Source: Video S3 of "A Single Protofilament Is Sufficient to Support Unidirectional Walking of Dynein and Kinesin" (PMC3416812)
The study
The authors ask how many protofilaments of a microtubule the motors dynein and kinesin need as a track. They compare ordinary microtubules with zinc-induced tubulin polymers. In a zinc-sheet, neighbouring protofilaments are antiparallel and face opposite sides, so motor binding sites are expected to be exposed on only one protofilament, at one edge. There are no cells; all proteins are purified.

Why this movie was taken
It belongs to a set of gliding assays with microtubules or zinc-sheets, with or without glutaraldehyde fixation, on dynein or kinesin. Here zinc-sheets, listed without glutaraldehyde fixation, are placed on glass coated with porcine brain cytoplasmic dynein, in buffer with 1 mM ATP. Tubulin is from porcine brain. The methods give dark-field microscopy for gliding assays, so polymers appear bright on a dark background without a fluorescent marker. Single greyscale panel; yellow scale bar 2 µm. Playback is 40 times real speed; the frame interval is not stated and no clock is printed.

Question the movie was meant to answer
How do zinc-sheets behave on a dynein-coated surface: do they move, and if so, along what kind of path?

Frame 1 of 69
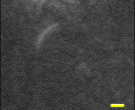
A single zinc-induced tubulin polymer lies on a bed of dynein motors, and it is already bent into a smooth arc about 5 µm long, with a radius of curvature of roughly 4 µm. The motors are fixed to the glass, so when they hydrolyse ATP and step toward a protofilament's minus end, they should push the polymer along with that protofilament's plus end leading; an antiparallel sheet as a whole has no single plus end. On an ordinary microtubule, the parallel protofilaments offer dynein many equivalent tracks. In a zinc-sheet, neighbouring protofilaments run antiparallel and face opposite sides, so the usable track is expected to be a single protofilament along one edge. The experiment asks whether dynein can drive a sheet with so little track, and whether pulling at one edge shapes its path.

One frame cannot show motion or which way the gripped protofilament points. The curvature could be intrinsic to this unfixed sheet, since an asymmetric lattice may bend, or it could be imposed by motors pulling off-centre or by attachment to the surface. Dark-field contrast comes from scattered light and does not resolve protofilaments or the sheet's edges. The polymer is evenly bright and continuous along most of its length, so it is probably one intact sheet lying close to the glass.

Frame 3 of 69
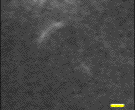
The dynein bed appears to be driving the sheet lengthwise: its upper end advances by roughly 0.8–0.9 µm while the opposite end withdraws by a similar amount, most of it in the second of the two steps. Because both ends shift in the same sense and the length stays about the same, this looks like gliding rather than growth at one end and loss at the other. Surface-bound dyneins are probably walking toward the minus end of the protofilament they grip, so that protofilament's plus end would lead.

The leading end also turns toward the concave side, so the sheet roughly follows its own arc, clockwise as viewed. That would fit off-centre force from one edge, or a naturally curved sheet sliding along its own shape. The displacement is still short, so brief drift is not fully excluded, and the speed cannot be calculated without a frame interval.

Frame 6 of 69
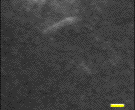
Dynein keeps propelling the sheet lengthwise: both ends move on by about 1.7 µm, slowly in the first step and at roughly 0.7 µm per frame in the next two, while its length stays near 5 µm. A faint scatterer nearby stays put, so drift of the whole field is now unlikely and motor-driven gliding is the better reading. The sheet's body stays on its own track even through the slow step, which suggests that enough motors hold it at any time to prevent it from diffusing away.

The sheet also changes shape as it travels. It first straightens as its front runs on nearly straight, then its leading portion bends again toward the same side, leaving the rear almost straight. Its overall orientation has turned roughly 15° clockwise. This weakens the idea of a rigid arc sliding along its own shape. The unfixed sheet is probably flexible, with its free leading tip redirected as it meets new dyneins and its rear following. The repeated turn to one side could reflect edge-biased pulling or a mild intrinsic bend; this interval cannot separate them.

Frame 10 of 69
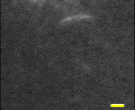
Dynein carries the sheet forward by another 2.5–3 µm, at about 0.7 µm per frame, and the path keeps curving to the same side. The turn is gentle: the sheet's overall axis rotates roughly another 15° clockwise, giving a path radius near 10 µm. The leading portion now heads about 60° away from the axis on which the sheet started. Its length remains close to 5 µm, apart from fluctuations at the faint ends, so there is still no sign of net assembly or loss. The rear now lies about where the middle lay before, so the body is following the front's track rather than sweeping sideways.

The bend, previously concentrated near the front, now spreads along much of the sheet as a gentle arc. A turn that keeps the same sense is less like random wandering of a flexible tip and more like a persistent bias. Dyneins pulling along one exposed edge could supply it, but so could an intrinsic bend in the unfixed lattice that relaxes and returns as motors bind and release.

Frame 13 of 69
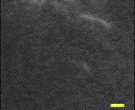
Dynein drives the sheet about another 3 µm, and the turn now sharpens: the long axis rotates roughly 30° clockwise, with front and rear covering similar distances. Travel per frame is somewhat greater than before, near 1 µm against about 0.6 µm, though the faint ends make single steps uncertain. The sheet shows no visible stall, reversal or net change in length, so dyneins probably keep enough contact to pull continuously even though the usable track is expected to be one protofilament wide.

The rear moves roughly into the course taken by the middle and front, so the sheet is still being threaded around a curve. That path now has a radius of about 5–6 µm. The sheet's own bend deepens and then relaxes to a shallower arc while turning continues, which argues further against sliding of a fixed shape. A persistent one-sided bias fits edge-biased pulling, but a flexible lattice with a preferred curvature remains possible.

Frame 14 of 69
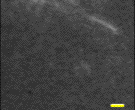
Dynein drives the sheet forward by one more step of roughly 1.2 µm, similar to the recent pace of about 1 µm per frame. Front and rear advance by nearly the same amount and the length holds near 4.5–5 µm, so the motors are moving an intact polymer, with no visible slipping or pausing.

The long axis rotates another 7–9° clockwise, continuing the same one-sided turn. The front heads more steeply into the curve than the rear, which slides into the place the sheet's own body occupied a frame earlier. Dyneins along the body probably hold the rear on this course while the tip is steered by the next motors it meets.

The sheet stays gently bowed, its concave side toward the inside of the turn. That matches both edge-biased pulling and a preferred lattice curvature, so this step adds persistence to the turning but does not separate the two.

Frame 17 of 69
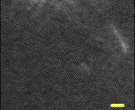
Dynein keeps threading the sheet around the same curve. It advances about 3–3.5 µm and the long axis swings another 30° or so clockwise, while its length stays near 5 µm. The rear now lies where the forward half of the body was at frame 14, so motors are still pulling the sheet along its own track rather than pivoting it about a fixed point.

Advance and rotation again give a path radius of roughly 6 µm, matching the earlier tight stretch. The sheet has now turned through rather more than a right angle overall, without reversing. Chance steering by individual motors should vary in sign, so a bias built into the sheet or its contact with dynein is more likely. Dynein gripping one exposed edge could produce it, but the marked bend the sheet already had at the start keeps intrinsic curvature plausible.

The leading part looks broader and more diffuse, perhaps because the tip wobbles before new dyneins capture it, although slight defocus would look similar.

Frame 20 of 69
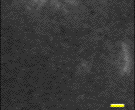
Dynein carries the sheet another 3 µm or so, still near 1 µm per frame, and the long axis turns about 30° further clockwise. The total turn is now about 140°, with no pause or reversal, and the length stays close to 5 µm.

The nearly straight sheet bows again as it moves: the front heads inward first while the rear keeps the older heading, then the curve spreads along the body. The rear ends up where the front half lay at frame 17. Dyneins ahead probably capture and redirect the tip, while those behind guide the body along the same track. The renewed bow has a radius of roughly 5–6 µm, close to that of the path, so the bend may simply reflect the curved track, or a preferred lattice curvature may be steering it. Edge-biased pulling remains compatible with both.

The whole sheet is now dimmer and more diffuse, so the tip broadening noted at frame 17 was more likely defocus than wobble.

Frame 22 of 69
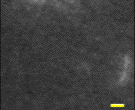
Dynein moves the sheet on by another 1.6 µm or so, about 0.5 µm in the first step and 1 µm in the second, and its long axis turns about 13° further clockwise, so the front now heads toward the inside of the loop. The sheet has rotated by roughly 150° in one sense. Advance and rotation give a path radius near 7 µm, so the bias has stayed fairly constant over the recent travel as the sheet crossed fresh motors. That makes a local patch of unevenly placed dynein an unlikely cause and points to something carried by the sheet, either its single exposed edge or its preferred curvature.

The sheet is clearly bowed midway through the interval, then straightens somewhat while still turning. This probably reflects motors releasing and recapturing a flexible lattice, and it again argues against a fixed arc. Both ends are faint and defocused, but judged against its own dimmed brightness the sheet is still about 5 µm long, so there is no evidence of tubulin loss.

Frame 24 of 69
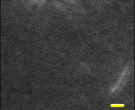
Dynein keeps the sheet gliding without a break: both ends advance about 1.6 µm, roughly 0.8 µm per frame, and the long axis swings about 20° further clockwise. The sheet has now turned by roughly 170° in all, so it is heading back nearly opposite to its original direction. Advance and rotation give a path radius near 5 µm, a little tighter than the preceding stretches.

Midway through the interval the front bends inward while the rear still keeps its older heading; the rear then follows and the sheet becomes straighter. This bow-and-straighten cycle has now recurred several times, as expected if dyneins redirect a flexible front and then draw the body after it. Turning continues through the straighter phase, so a visible bend is not needed at every moment, which slightly favours edge-biased pulling without excluding a preferred lattice curvature.

The sheet looks sharper again at much the same length, supporting defocus rather than tubulin loss earlier.

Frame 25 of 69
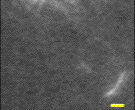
Dynein pushes the sheet on by about 1 µm in this single step, and the sheet bows clearly again with its concave side toward the inside of the loop. The front now heads roughly 25–30° further into the turn than the rear, while the axis joining the two ends rotates only about 5–8° clockwise. Each end moves roughly along its own local direction, so the motors are still drawing the sheet lengthwise along a curved track instead of swinging it sideways.

The bend radius is about 5 µm, again close to that of the path. Dyneins near the front have probably captured the flexible tip on a new heading while those behind still hold the rear on the old one. Because the bow returns so quickly, the slight preference for edge-biased pulling drawn from the straighter phase at frame 24 should be held loosely; a preferred lattice curvature fits equally well. Length is unchanged, and the brighter sheet comes with a brighter background, so it does not indicate added tubulin.

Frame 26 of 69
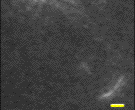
Dynein keeps drawing the sheet lengthwise around the loop. It advances about 0.8–0.9 µm at both ends, and the long axis turns about 10° further clockwise. The stationary scatterer inside the loop has not moved, so this is still motor-driven travel. The sheet has now turned by roughly 180° in all, a half circle, without reversing.

Unlike the earlier bends that quickly relaxed, this bow persists through the step: the front still heads about 30° further inward than the rear, and both have turned by a similar amount. The rear is following into the curve as the front moves onto new motors. Over this one step the sheet resembles an arc sliding along its own curve, which suits a preferred lattice curvature, but dyneins pulling along one edge could hold the same bend. Sheet and background dim together, so there is no evidence of tubulin loss.

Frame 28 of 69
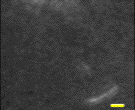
Dynein keeps drawing the sheet around the loop, but its advance is less even than before: roughly 0.5 µm in the first step, then about 1.2 µm in the second. Most of the rotation, about 18° clockwise in all, comes with the longer step. Turning therefore seems tied to distance travelled rather than time, as expected if steering comes from the sheet's contact with successive motors or from its shape. The slower step could mean fewer productive dyneins or brief drag, although uneven frame sampling would look the same.

The sheet has now turned through about 200°, on a path radius still near 6 µm over this stretch. The bow persists through the slow step and then becomes shallower as the rear swings toward the front's heading. That limits the fixed-arc resemblance noted at frame 26 to a brief phase, and suggests a flexible sheet straightening as it is pulled along. Edge-biased pulling and preferred curvature both remain possible.

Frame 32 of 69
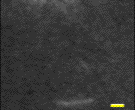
Dynein keeps the sheet gliding, moving it about 4 µm over four steps, but the turn loosens. The long axis rotates only about 20° further clockwise, roughly half the turning per micrometre seen around most of the loop, so the path radius widens to about 10–11 µm. The sheet is now past a half circle, still with no reversal, and its length remains near 5 µm.

The sheet flattens as the rear follows the front, becoming nearly straight midway, then bows slightly inward again at its front. The straighter body accompanies the wider path, probably because dyneins along its length hold it on one heading until the tip is redirected. The constant bias inferred at frame 22 therefore needs qualifying: its direction persists, but its strength varies. That could reflect changing numbers of motors gripping one edge, or a preferred curvature partly overridden by the motors. Steps remain uneven, at roughly 0.7–1.4 µm, without a stall.

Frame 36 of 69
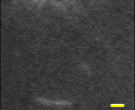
Dynein keeps the sheet gliding along the wide part of its loop, but somewhat more slowly: both ends advance about 3 µm over four steps, roughly 0.7–0.9 µm each, with no stall. The rear now lies on the track that the front half occupied at frame 32, so motors are still threading the sheet lengthwise. Its long axis turns only about 11° further clockwise, giving a path radius of very roughly 16 µm. The weaker turning first seen over frames 28–32 has therefore loosened further, although its direction still has not reversed.

The sheet straightens midway, then its front third bends inward by about 20–25° while the rear stays nearly straight. Dyneins along the body probably hold the older heading until the flexible tip is redirected. The widest stretch of path thus coincides with the straightest body. The bend returns to the same side even after this straighter run, so the bias still seems to travel with the sheet, as edge-biased pulling or a preferred lattice curvature would both predict. Length stays near 5 µm.

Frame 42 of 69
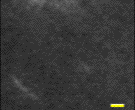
Dynein keeps the sheet gliding, and the turn tightens again: the sheet advances about 5 µm while its long axis swings roughly 35° clockwise, giving a path radius of about 8 µm. The weaker turning of frames 28–36 was therefore a phase, not a lasting loss of bias. The total turn is now roughly 270°, three quarters of a circle, still without reversal.

Progress slows sharply between frames 38 and 39, when the front barely advances, the rear creeps on, and the long axis hardly rotates. Meanwhile the tip curls more steeply inward. The front may have briefly met drag or a poorly placed motor while dyneins behind kept pushing, bending the flexible lattice; uneven sampling could explain the slow step but not the curl. Travel and rotation then resume together, again linking turning to distance moved.

The sheet ends nearly straight, as its rear follows the tip's new heading. Both edge-biased pulling and preferred curvature remain possible.

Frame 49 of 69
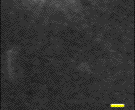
Dynein keeps threading the sheet around the loop, now along a tighter curve. The sheet advances about 4.5 µm as its long axis swings roughly 50° clockwise, giving a path radius near 5–6 µm, much like the tighter parts of the early loop. Its rear ends almost where its tip was at frame 42, so the body is still following its own track. The total turn is now about 315–320°, without reversal.

Progress averages only about 0.65 µm per frame and is uneven: the sheet creeps by about 0.2 and 0.3 µm at the first and third steps, advances about 1 µm in the steps after each, then slows again at the end. Fewer productive dyneins or brief drag could cause this, though uneven sampling remains possible. By frame 48 the front heads further inward than the rear, which then swings in behind it.

The return to a tight radius suggests the sheet keeps a preferred turning strength that its contacts with motors modulate, compatible with edge-biased pulling or lattice curvature. It looks shorter because it has dimmed and its ends are faint; against its own brightness it is still about 5 µm long, so there is no evidence of tubulin loss.

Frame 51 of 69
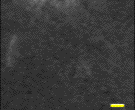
Dynein keeps the sheet gliding along the far side of its loop and picks up speed again: it advances about 1.8–2 µm over two steps, close to 1 µm per frame against the 0.65 µm average just before. The slow steps before frame 49 therefore left the sheet mobile. They fit a temporary shortage of productive dyneins or brief drag, although uneven sampling is still possible.

The long axis turns about 12° further clockwise, bringing the total to roughly 330° without reversal. Path radius over this short run is about 9 µm, looser than the preceding stretch but within the range seen around the loop. The front again heads inward of the rear, so the sheet bows gently toward the loop's centre, probably as new dyneins redirect the tip while those behind hold the older heading. Edge-biased pulling and preferred lattice curvature still fit equally well. Length is near 5 µm, so there is still no tubulin loss.

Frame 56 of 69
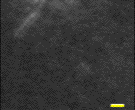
Dynein brings the sheet to the end of its first full turn. It carries the sheet forward by about one body length, 4.7 µm over five steps, so its rear now lies almost exactly where its tip was at frame 51. That close retracing shows the motors still threading the lattice along its own track. The pace averages about 0.9 µm per frame without a stall, so the recovery seen at frame 51 has lasted.

The long axis swings roughly 30° further clockwise on a path radius near 9 µm, bringing the total turn to about 360°, still without reversal. The sheet has regained its starting heading but lies about 3 µm from where it started, on the outer side, so the loop does not close: the turning is persistent without being a fixed circle. The front heads inward through most of the interval, then the rear swings in behind it and the sheet ends nearly straight, probably as dyneins capture the flexible tip first. Edge-biased pulling and preferred lattice curvature remain unseparated.

A faint streak now extends ahead of the tip, appearing abruptly by frame 55. Both main ends keep moving at similar rates, so it is probably another polymer or background scatter, not tubulin assembly.

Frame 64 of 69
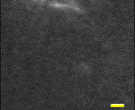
Dynein carries the sheet over the crest of its loop on a second lap, about 6.5 µm at roughly 0.8 µm per frame, slowing to about 0.4 µm in the last step but never reversing. The long axis swings about 55° further clockwise, so the path radius tightens to 6–7 µm, close to its early value. The sheet has now turned through about 415° in one sense, well past a full circle.

Nearly straight at frame 57, the sheet then bends inward at its front. The curve spreads along the body by frames 60–61, and a bow remains at frame 64. Dyneins ahead probably redirect the flexible tip while those behind keep the rear on its track. The second lap runs 2–3 µm outside the first, so tight turning has returned over fresh surface. That strengthens the case for a bias carried by the sheet, but edge-biased pulling and preferred lattice curvature still fit equally.

The tip turned away from the faint streak ahead, and haze there stays behind, supporting separate scatter over tubulin assembly.

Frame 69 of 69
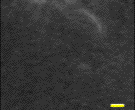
Dynein is still driving the sheet along a curved path when the movie ends. The sheet advances about 0.6–0.9 µm per frame at first, then speeds up to 1.1–1.4 µm, moving about 5 µm in all. Its rear follows the track its middle and front took. Fewer productive dyneins or brief drag could explain the slower start, though uneven sampling remains possible.

The long axis swings about 45° further clockwise, giving a path radius near 6 µm and a total of about 460°, one and a quarter turns without reversal. The sheet bows more and more strongly as it goes, its front heading 35–40° or more inward of its rear by the end. Dyneins have probably redirected the flexible tip again. In the last frame its middle crosses the first-lap track, close to where it lay at frame 13, but heading about 35° further inward. Sheet and background dim together, so tubulin loss is not indicated.

Dynein can therefore move a zinc-sheet persistently along a one-sided, curved path, consistent with the single protofilament track expected at its edge. This one unfixed sheet cannot separate edge-biased pulling from preferred lattice curvature; stiffened, fixed sheets would help test that.

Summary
Dynein fixed to the glass uses ATP to step toward the minus end of whichever protofilament it grips, so a free polymer is pushed lengthwise. A zinc-sheet is expected to offer such a track on only one protofilament, at one edge. Times are frame numbers, because the frame interval is unknown and speed in real time cannot be given.

One sheet about 5 µm long glides from the first frames and turns clockwise as viewed throughout. It heads almost opposite to its start by frame 25, has turned three quarters of a circle by frame 42, regains its starting heading by frame 56 about 3 µm from where it began, and reaches about 460° by frame 69. It travels nearly 60 µm, about 0.85 µm per frame. Path radius is mostly 5–9 µm but opens to about 10 µm over frames 6–10 and to 11–16 µm over frames 28–36, where the sheet's body is also straightest. The sheet repeatedly bows and straightens, probably because dyneins capture and redirect its flexible front before the rear follows. It slows briefly, for example near frames 38–39, 42–45 and 63–65, but never reverses. No net tubulin loss is evident.

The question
For this sheet, the movie clearly answers whether and how it moves: dynein drives it persistently along a curved, one-sided, roughly circular path that does not close. Frames 1, 14, 25, 42, 56 and 69 show successive headings around the loop, while a stationary scatterer inside it rules out field drift. In the companion movie of microtubules on dynein, by contrast, paths are nearly straight.

For zinc-sheets in general the answer is partial, since this is one polymer. The mechanism is not shown. Off-centre pulling on one edge fits, but so does a preferred curvature of the unfixed lattice; elsewhere, protofilament bundles split from microtubules curve strongly and circle on kinesin (PMC5175155). A sideways bias in dynein's stepping is a third possibility, since porcine dynein rotates gliding microtubules (PMC4569553), though a single-protofilament track should limit it. Dark-field imaging cannot show which protofilament dynein holds, so the movie is consistent with a single-protofilament track without proving it.

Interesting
1. The sheet never reverses, although its protofilaments are antiparallel. Dynein probably engages only one polarity productively; I am moderately confident. Polarity-marked kinesin or dynein bound to sheets, viewed by electron microscopy, would test which protofilaments are accessible.

2. The second lap turns as tightly as the first on surface 2–3 µm outside it, and at frame 69 the sheet's middle crosses its frame 13 position heading about 35° further inward. Steering therefore seems to travel with the sheet and not to be dictated by a fixed pattern of motors; I am moderately confident. Companion movies complicate a simple fixed handedness: a fixed sheet on kinesin circles one way and then appears to turn the other. On dynein, a fixed sheet moves only about 1.6 µm in bursts, so it does not settle whether a stiff sheet would circle. Scoring turn sense in many sheets, fixed and unfixed, would help separate edge pulling, lattice curvature and handedness.

3. Turning strength and pace vary separately: slow and fast steps turn the sheet by about the same 8–9° per micrometre, so turning follows distance moved rather than time. The tip also curls as progress slows at frames 38–39. Few motors may hold the narrow track, letting drag or a poorly placed dynein bend the front. I am unsure, because frame sampling may be uneven. Varying dynein density with timed, faster imaging would test it.

